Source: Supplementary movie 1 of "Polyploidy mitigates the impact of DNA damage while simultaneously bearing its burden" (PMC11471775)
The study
The authors compare diploid and stably polyploid lines of the human hepatocellular line Huh7, using flow cytometry and time-lapse microscopy to follow cell cycle progression and cell fate, with and without DNA-damaging drugs.

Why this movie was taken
It is the diploid example in a set of three movies of diploid and polyploid cells, cited with the experiments under physiological conditions, so probably without drug. The caption and file order point to movie 1; no label in the frames confirms the ploidy. Cells express the Fucci cell cycle reporter: AzaleaB5 (red) alone marks G1, h2-3 (green) alone marks S phase, and both together (yellow to orange in the overlay) mark G2/M. Single panel, fluorescence only; cell outlines are not labelled. In the paper's time-lapse imaging, pictures were taken every 15 min for up to 114 h; the part shown here is not stated. No clock or scale bar is visible in the frames shown.

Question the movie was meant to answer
How does a diploid Huh7-Fucci cell progress through the cell cycle, and what happens to its nucleus and reporter colours over time?

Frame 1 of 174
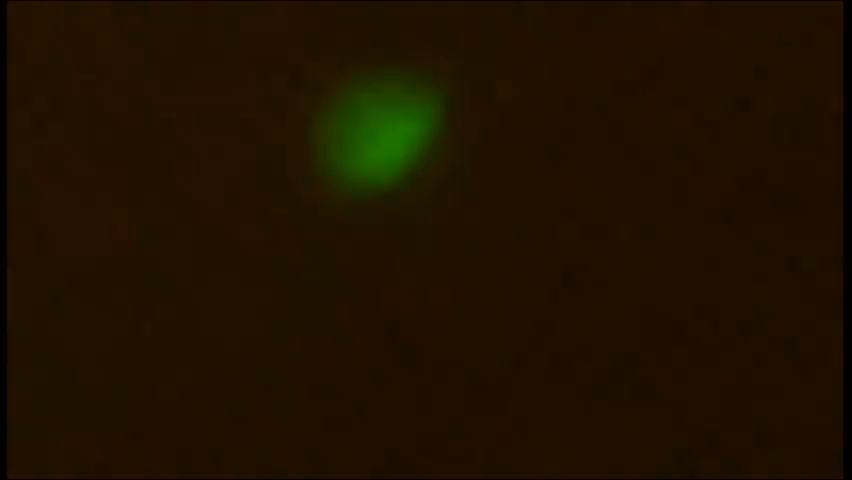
The cell is most likely replicating its DNA: its single visible nucleus contains h2-3 without detectable AzaleaB5, the combination that marks S phase. It is a Huh7 hepatocellular carcinoma cell, presumably the diploid line growing without drug, although one frame cannot establish ploidy.

The reporter reads out two ubiquitin ligases. In Fucci designs of this type, known from other work, AzaleaB5 is fused to a Cdt1 fragment that CUL4-Ddb1 destroys while DNA is being replicated, and h2-3 to a Geminin fragment that APC/C-Cdh1 destroys from late mitosis through G1. The nucleus therefore carries AzaleaB5 in G1, h2-3 in S, and both in G2 and M, once replication ends and the Cdt1 fragment can build up again. The cell body is unlabelled, so its outline and any neighbours lacking reporter are invisible.

The signal fills a compact, roughly oval nucleus and is stronger on one side, which may only reflect nuclear thickness or focus. How far S phase has progressed cannot be judged from this frame. The movie will test whether this cell regains AzaleaB5 in G2, divides its nucleus in two, and passes G1 to both daughters, or instead stalls, skips division or dies.

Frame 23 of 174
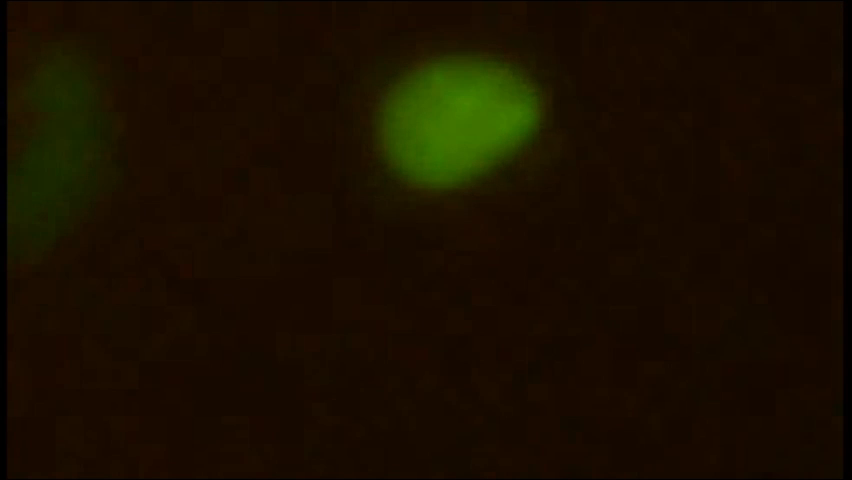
The cell has probably finished most of its DNA replication and is entering G2. Its nucleus holds only h2-3 up to about frame 10, gains roughly half as much h2-3 again by frame 14, and then changes little. AzaleaB5 becomes measurable at about frame 13 and rises steadily, reaching about a third of the h2-3 signal by frame 23. The background darkens slightly over the same frames, so a general rise in that channel does not explain it. Underneath, CUL4-Ddb1 is probably losing its grip on the Cdt1 fragment as replicating forks disappear, while APC/C-Cdh1 stays off and keeps the Geminin fragment. The mixed signal is still weak at frame 23, so this is early G2 at most.

The nucleus also looks larger and more sharply bounded, as expected when DNA content and nuclear protein rise, although flattening or better focus would contribute. It remains single, with no sign of mitosis.

A second, dimmer h2-3-positive nucleus enters at the field's edge from about frame 11. It is probably a neighbour migrating in, since the first nucleus was not seen to divide.

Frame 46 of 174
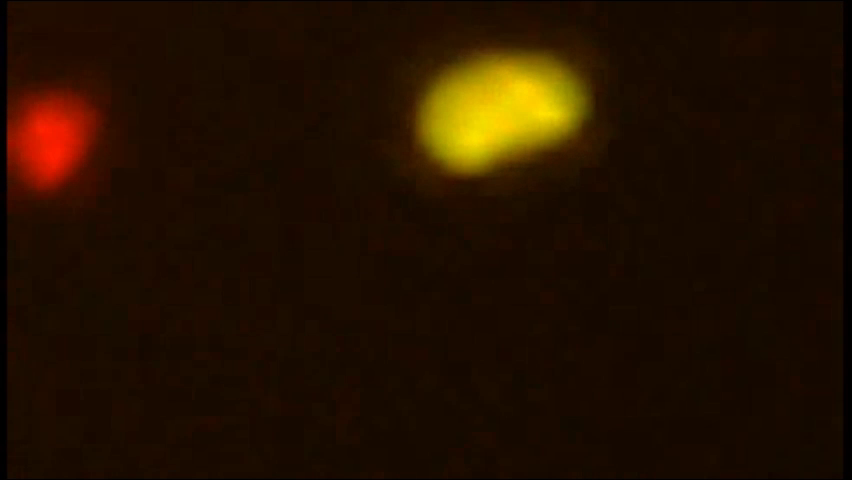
The cell moves deeper into G2: AzaleaB5 climbs steadily in its nucleus while h2-3 is retained and also rises, giving a strong double signal by frame 46. Loss of h2-3 would instead have meant APC/C-Cdh1 switching on, so the Cdt1 fragment is probably building up simply because replication-coupled CUL4-Ddb1 destruction has ended. The gradual rise fits synthesis of new reporter after that release. Every third frame of the file repeats the one before, so if each new picture is one 15 min step, the climb since frame 23 took about 4 h.

Mitosis has not begun, since the reporters stay confined to a single, sharply bounded nucleus, implying an intact envelope. One side of the nucleus flattens and becomes indented, perhaps under cytoskeletal pressure; this is not division.

The dim S-phase neighbour moves out of view by about frame 35. The AzaleaB5-only nucleus arriving from frame 26 is a different cell, in G1, because both are present together at frame 31.

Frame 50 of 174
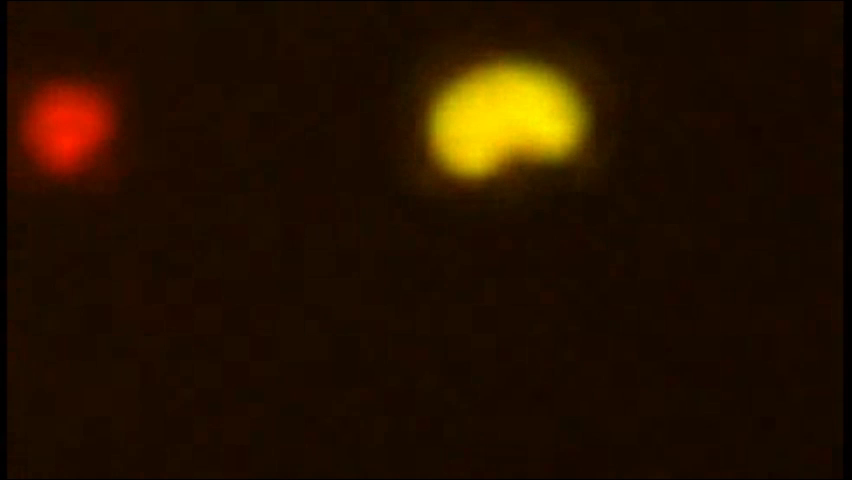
The cell is still in G2, and its nucleus is being reshaped, perhaps in preparation for mitosis. The shallow indentation seen earlier deepens from frame 47 to 50, bending the nucleus into a kidney shape with little change in its length. AzaleaB5 and h2-3 both remain strong and sharply confined to the nucleus, so the envelope is probably still intact and APC/C has not visibly begun clearing the Geminin fragment. The double signal looks slightly brighter, which could mean further reporter build-up or the same protein packed into a thicker nucleus.

The notch probably marks where the cytoskeleton presses or pulls on the envelope. In other cells, centrosomes often sit in such a hollow, and dynein on microtubules dents the envelope in late G2 and prophase. Neither is labelled here, and interphase nuclei in migrating cells can indent too, so the notch alone does not show mitotic entry.

The neighbour, still AzaleaB5-only and therefore in G1, migrates fully into view.

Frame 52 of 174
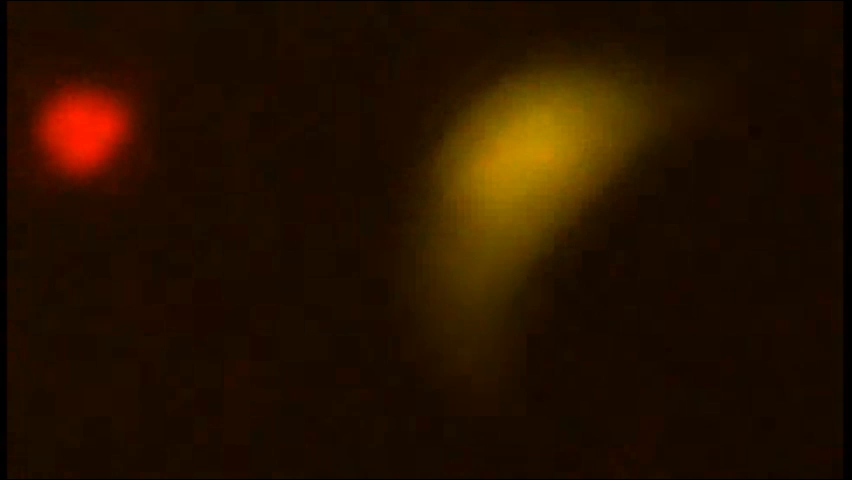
The cell has entered mitosis: its nuclear envelope has most likely broken down, releasing both reporters into the cytoplasm. Between frames 50 and 52, a single 15 min step if each new picture is one (frame 51 repeats frame 50), the sharp, kidney-shaped nucleus gives way to a dimmer, diffuse double signal that fills a much larger, tapering shape. That shape is probably the cell body, made visible for the first time and brightest where the cell is thickest. The G1 neighbour's nucleus stays compact and bright, so a general loss of focus does not explain the change.

In other cells, CDK1-cyclin B disassembles lamins and pores, giving microtubules access to the chromosomes. The summed signal of each reporter hardly changes across this step, so the dimming is dilution into the cytoplasm, not destruction, and APC/C has not cleared the Geminin fragment. The elongated outline suggests rounding is incomplete, so this is probably prometaphase, though chromosomes are unlabelled. Envelope rupture in a dying cell remains possible, but the preceding G2 build-up and deepening notch favour mitotic entry.

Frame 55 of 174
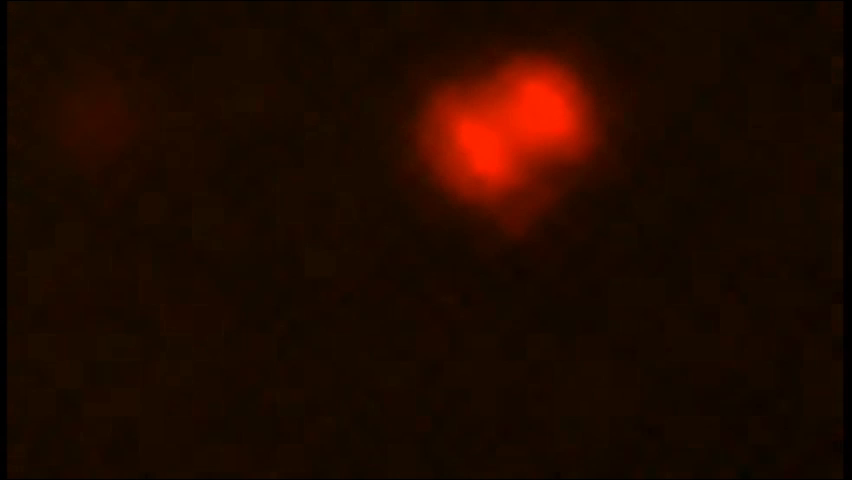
The cell has passed through mitosis and is leaving it with two AzaleaB5-only masses, most likely daughter nuclei entering G1. At frame 53 it was a compact sphere still filled with both reporters, so it had completed mitotic rounding, which supports mitotic entry over the envelope rupture of a dying cell. By frame 55, one new picture later and so about 15 min if the paper's interval applies, h2-3 has fallen to the faint level seen in any AzaleaB5-only nucleus, while the summed AzaleaB5 is unchanged. APC/C, by then probably with Cdh1, has evidently destroyed the Geminin fragment selectively.

AzaleaB5 is brightest in two cores within a dimmer surround, as expected if new envelopes are re-importing it from the cytoplasm. Clefts between the lobes suggest furrowing, but the signal still joins them, so completed cytokinesis is not shown.

The neighbour loses nearly all its AzaleaB5 over the same frames. Since the daughters stay bright, it is probably entering S phase, with CUL4-Ddb1 destroying the Cdt1 fragment before h2-3 becomes visible.

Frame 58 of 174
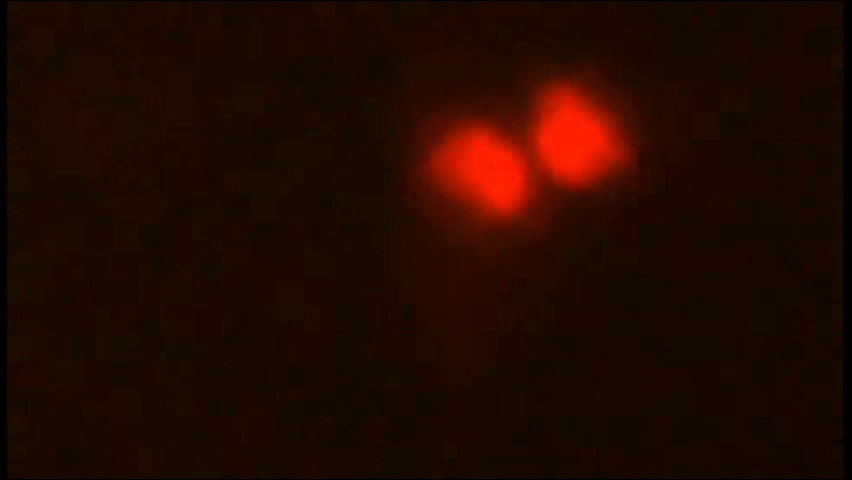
The two daughter nuclei are rebuilding and settling into G1. The two AzaleaB5 cores move apart by frame 56, and by frame 58 each is a brighter, more sharply bounded nucleus. The dim AzaleaB5 haze around them, which stretches into a tail at frame 56, has largely faded by then. The AzaleaB5 summed over both nuclei and haze stays nearly constant, so the nuclei brighten mainly because resealed envelopes and working pores draw the Cdt1 fragment out of the cytoplasm. The tail was probably cytoplasm of a daughter respreading after mitotic rounding.

h2-3 remains undetectable in both, so APC/C-Cdh1 is probably still active. A dark gap now separates the nuclei, favouring cytokinesis, but with the cell borders unlabelled a binucleate cell is not excluded.

The neighbour's last AzaleaB5 disappears without visible h2-3, so its S-phase entry is still unconfirmed.

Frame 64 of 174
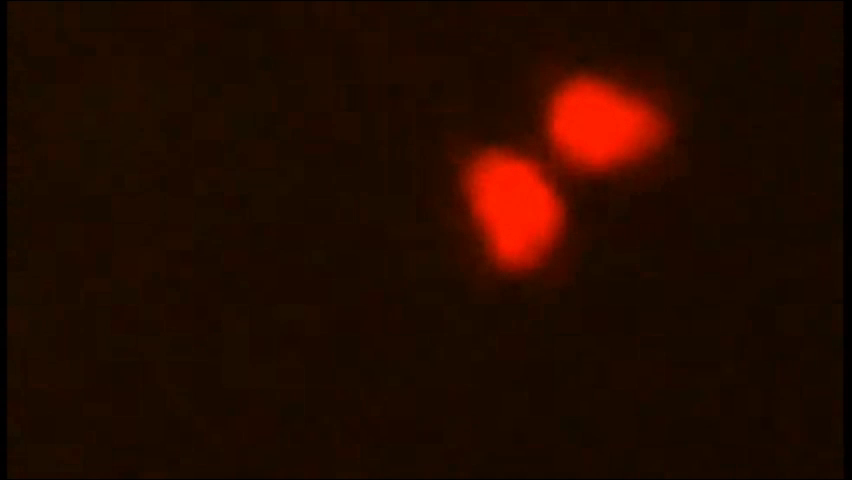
Both daughter nuclei are in early G1: they hold AzaleaB5 alone, with no h2-3 returning, so APC/C-Cdh1 is probably still clearing the Geminin fragment and replication has not restarted. The last cytoplasmic haze fades by about frame 61 and each nucleus becomes more evenly filled. This supports the earlier reading that sealed, import-competent envelopes are concentrating the Cdt1 fragment. The signal now looks saturated, so further accumulation cannot be judged.

The nuclei also begin to change shape and position separately. One slides and turns past its sister while the other stays nearer its place, and by frame 64 each tapers at an end pointing away from the other, with their centres somewhat further apart. The daughters are probably respreading and starting to crawl, with actin and microtubules pulling on their nuclei. Separate movement favours two cells, but nuclei can also shift within one binucleate cell.

Near the neighbour's last position, h2-3 is at most a trace barely above background by frame 64, so its S-phase entry remains unconfirmed.

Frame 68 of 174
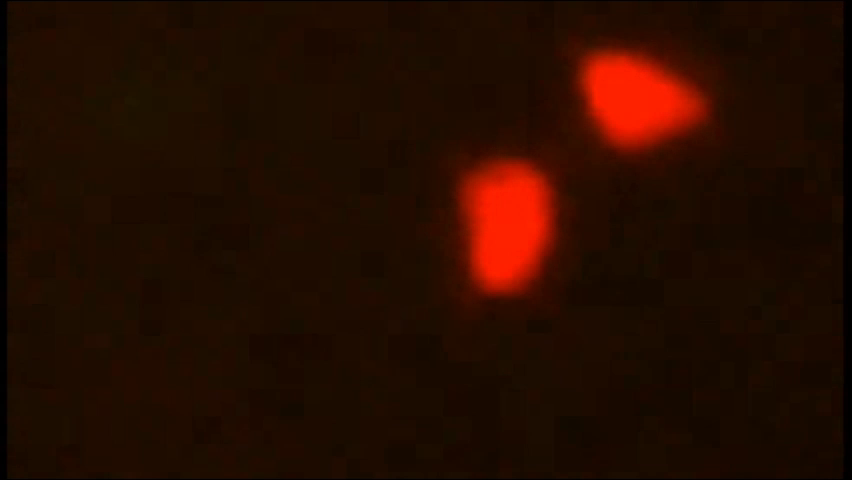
The two daughters are moving apart while still in G1, which strengthens the case that cytokinesis produced two separate cells. Their nuclei were almost touching at frame 64; by frame 68 a clear gap lies between them and their centres are roughly half as far apart again. Both shift, one more than the other. Actin-driven spreading and crawling of each daughter probably carries its nucleus along, although unlabelled cell borders still leave a large binucleate cell possible.

The faster nucleus becomes more triangular, with its point facing away from its sister, while the other broadens at its tapered end. Cytoskeletal tension probably deforms them, but these shapes do not show the direction of crawling.

Both keep strong AzaleaB5 without h2-3, so APC/C-Cdh1 probably remains active and replication has not begun. Far from the sisters, the h2-3 trace firms up into a faint patch by frame 68. It lies close to where the earlier neighbour lost its AzaleaB5, so it is probably that cell in early S phase, though it is still too faint to be sure.

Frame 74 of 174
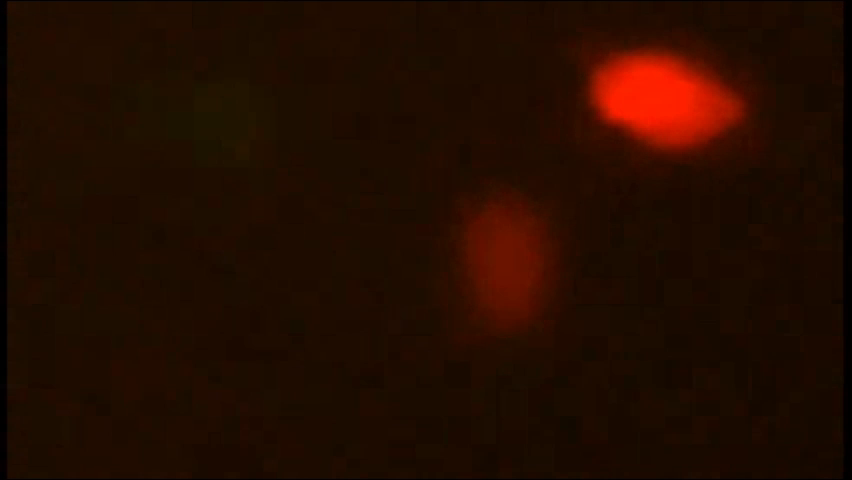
One daughter is probably crossing from G1 into S phase ahead of its sister. Its AzaleaB5 is still strong at frame 70, then falls steeply from frame 71 to a weak remnant at 74, while its sister stays bright. The nucleus keeps its size and no cytoplasmic haze appears, so the reporter is more likely being degraded than diluted or leaking out. As in other Fucci cells, replication forks loading PCNA probably let CUL4-Ddb1 destroy the Cdt1 fragment. The patchiness seen as it dims may reflect nucleoli or chromatin that saturation had hidden.

h2-3 is not yet detectable, so S phase is inferred; the Geminin fragment may still need time to accumulate after APC/C-Cdh1 shuts off.

The sister dims slightly toward its tapered end by frames 73 to 74, from thinning or early degradation. Nuclei sharing cytoplasm usually start replication together, so this asynchrony, with further separation, favours two cells. The distant h2-3 trace strengthens slightly, suggesting a real nucleus, perhaps the earlier neighbour in S phase.

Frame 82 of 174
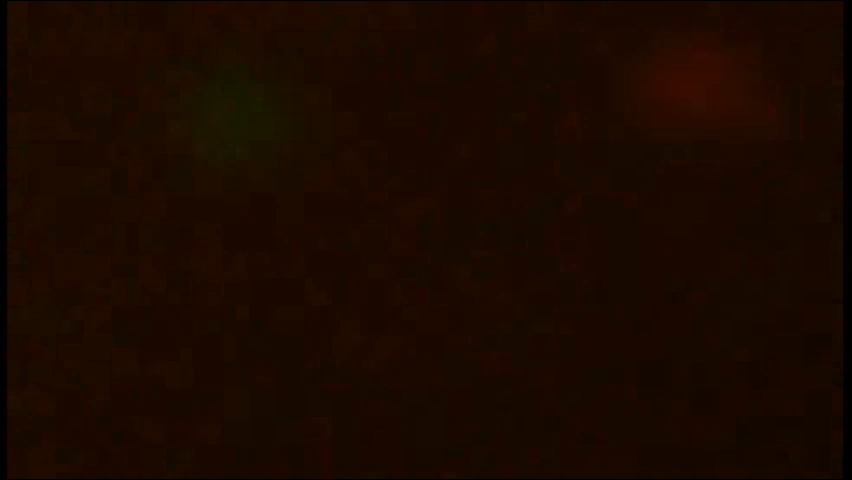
The second daughter is now probably following its sister into S phase. Its AzaleaB5 is still strong at frame 77, then falls steeply to a faint remnant by frame 82, while the first daughter's last trace is barely visible at frame 77 and gone by 79. Each nucleus loses most of its reporter within several frames, the second about five or six frames after the first. Bleaching or a focus shift should have dimmed both together, so each daughter has probably started replication on its own schedule, with CUL4-Ddb1 destroying its Cdt1 fragment. This further favours two separate cells.

Neither daughter shows h2-3 yet, so S phase remains inferred. The Geminin fragment probably needs time to build up after APC/C-Cdh1 shuts off.

The distant h2-3 signal brightens into a recognisable, still dim nucleus, consistent with S phase. If it is the earlier neighbour, its h2-3 became visible only some ten frames after AzaleaB5 vanished, so a similar dark interval could be expected in the daughters.

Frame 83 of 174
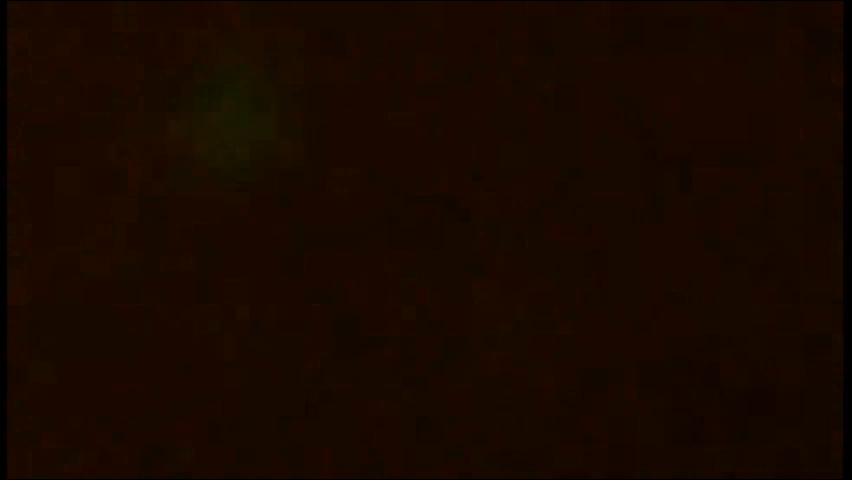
Both daughters are now in the dark interval between reporters, probably at the G1-to-S transition or in very early S phase. The second daughter's last AzaleaB5 disappears between frames 82 and 83, and neither nucleus shows detectable h2-3, even with the frame brightened. The distant h2-3-positive nucleus remains visible at about the same dim level, so a general loss of focus or signal does not explain this. The last drop continues the fall under way since about frame 79, with no sudden burst at the end, so it looks like the tail of ordinary degradation.

CUL4-Ddb1 has probably cleared the Cdt1 fragment at newly active replication forks, while the Geminin fragment is still too scarce to see after APC/C-Cdh1 inactivation. The daughters themselves are now invisible, so their positions and survival cannot be followed. The return of h2-3 in two nuclei would confirm that both have entered S phase.

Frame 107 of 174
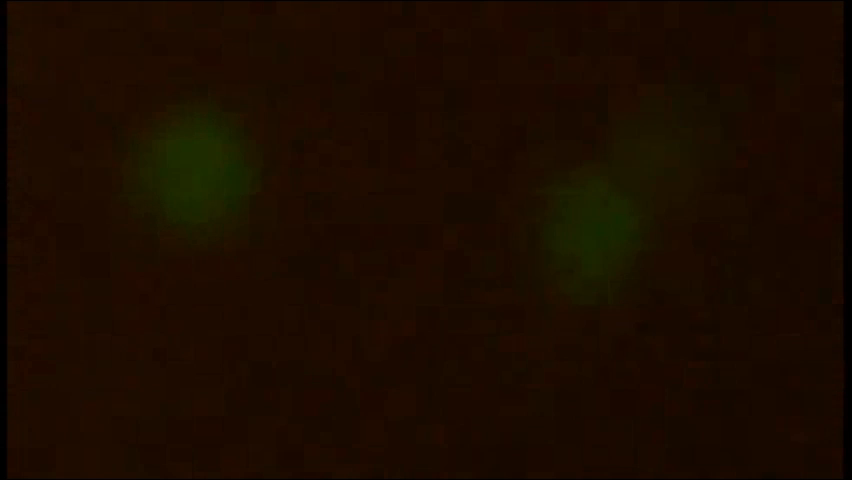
Two nuclei regain h2-3 without AzaleaB5, which most likely places both daughters in S phase and ends their dark interval. A trace appears in one at about frame 91 and in the other at about frame 95. This lag resembles the five or six frames that separated their AzaleaB5 losses, and each reappears roughly a dozen frames after going dark, much as the presumed earlier neighbour did. The daughters were invisible in between, so their identity is inferred from timing and number.

The h2-3 signal climbs gradually, whereas AzaleaB5 had fallen steeply. With APC/C-Cdh1 off, the Geminin fragment probably rises only as fast as it is made. By frame 107 the later nucleus is still dimmer, as expected if it started later; its mixed hue comes from the brightened background, not from G2.

The two nuclei converge until they nearly touch, probably as their cells crawl. This weakens separation as evidence for two cells, but the persistent asynchrony still favours them. The third nucleus keeps gaining h2-3 and looks larger, consistent with continuing S phase.

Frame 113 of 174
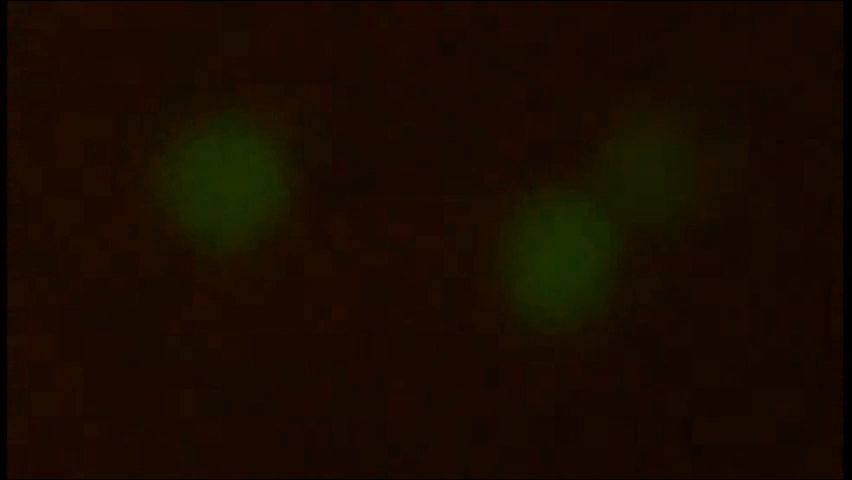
The two presumed daughters are still in S phase and are accumulating the Geminin fragment, each on its own schedule. The earlier nucleus had less h2-3 than the third nucleus at frame 107 but nearly matches it by frame 113. The later one stands out more clearly from the background yet remains well behind its sister. The third nucleus shows little net change, so a general brightening does not explain the sisters' gain. With APC/C-Cdh1 off, synthesis of the fragment probably continues to outpace its loss.

AzaleaB5 has not detectably returned in any nucleus, so CUL4-Ddb1 is probably still destroying the Cdt1 fragment at active replication forks, and G2 has not begun visibly.

The earlier nucleus also looks somewhat larger, as expected while DNA and nuclear protein increase, although the brighter signal could exaggerate its edge. It shifts slightly away from its sister while the third nucleus drifts toward the pair, probably through cell crawling. The sisters' signals still touch, but their unequal h2-3 levels continue to favour two separate cells.

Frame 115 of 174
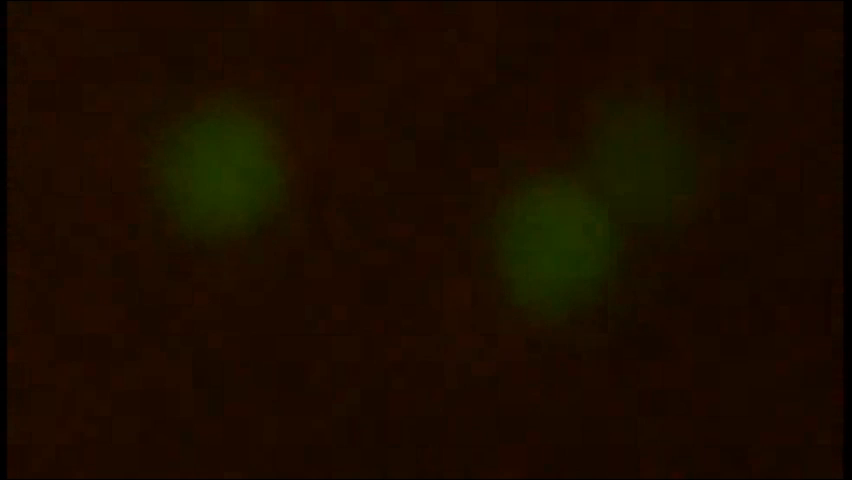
All three nuclei remain in S phase, with no clear cell-cycle step over these two frames. Each keeps h2-3 without a convincing return of AzaleaB5, and the order of brightness is unchanged: the third nucleus and the earlier presumed daughter stay close, and the later one remains clearly dimmer. Any gain in h2-3 is too small to separate from frame-to-frame variation, as expected if the Geminin fragment builds up slowly once APC/C-Cdh1 is off.

The third nucleus, probably the furthest into S phase, has a slightly mixed hue near its centre. That is no stronger than the compression patchiness around it, so it does not show that CUL4-Ddb1 has stopped destroying the Cdt1 fragment or that G2 has begun. The nuclei also hold their relative positions, and the presumed sisters still touch while keeping unequal h2-3, so whether they occupy two cells is no better resolved than before.

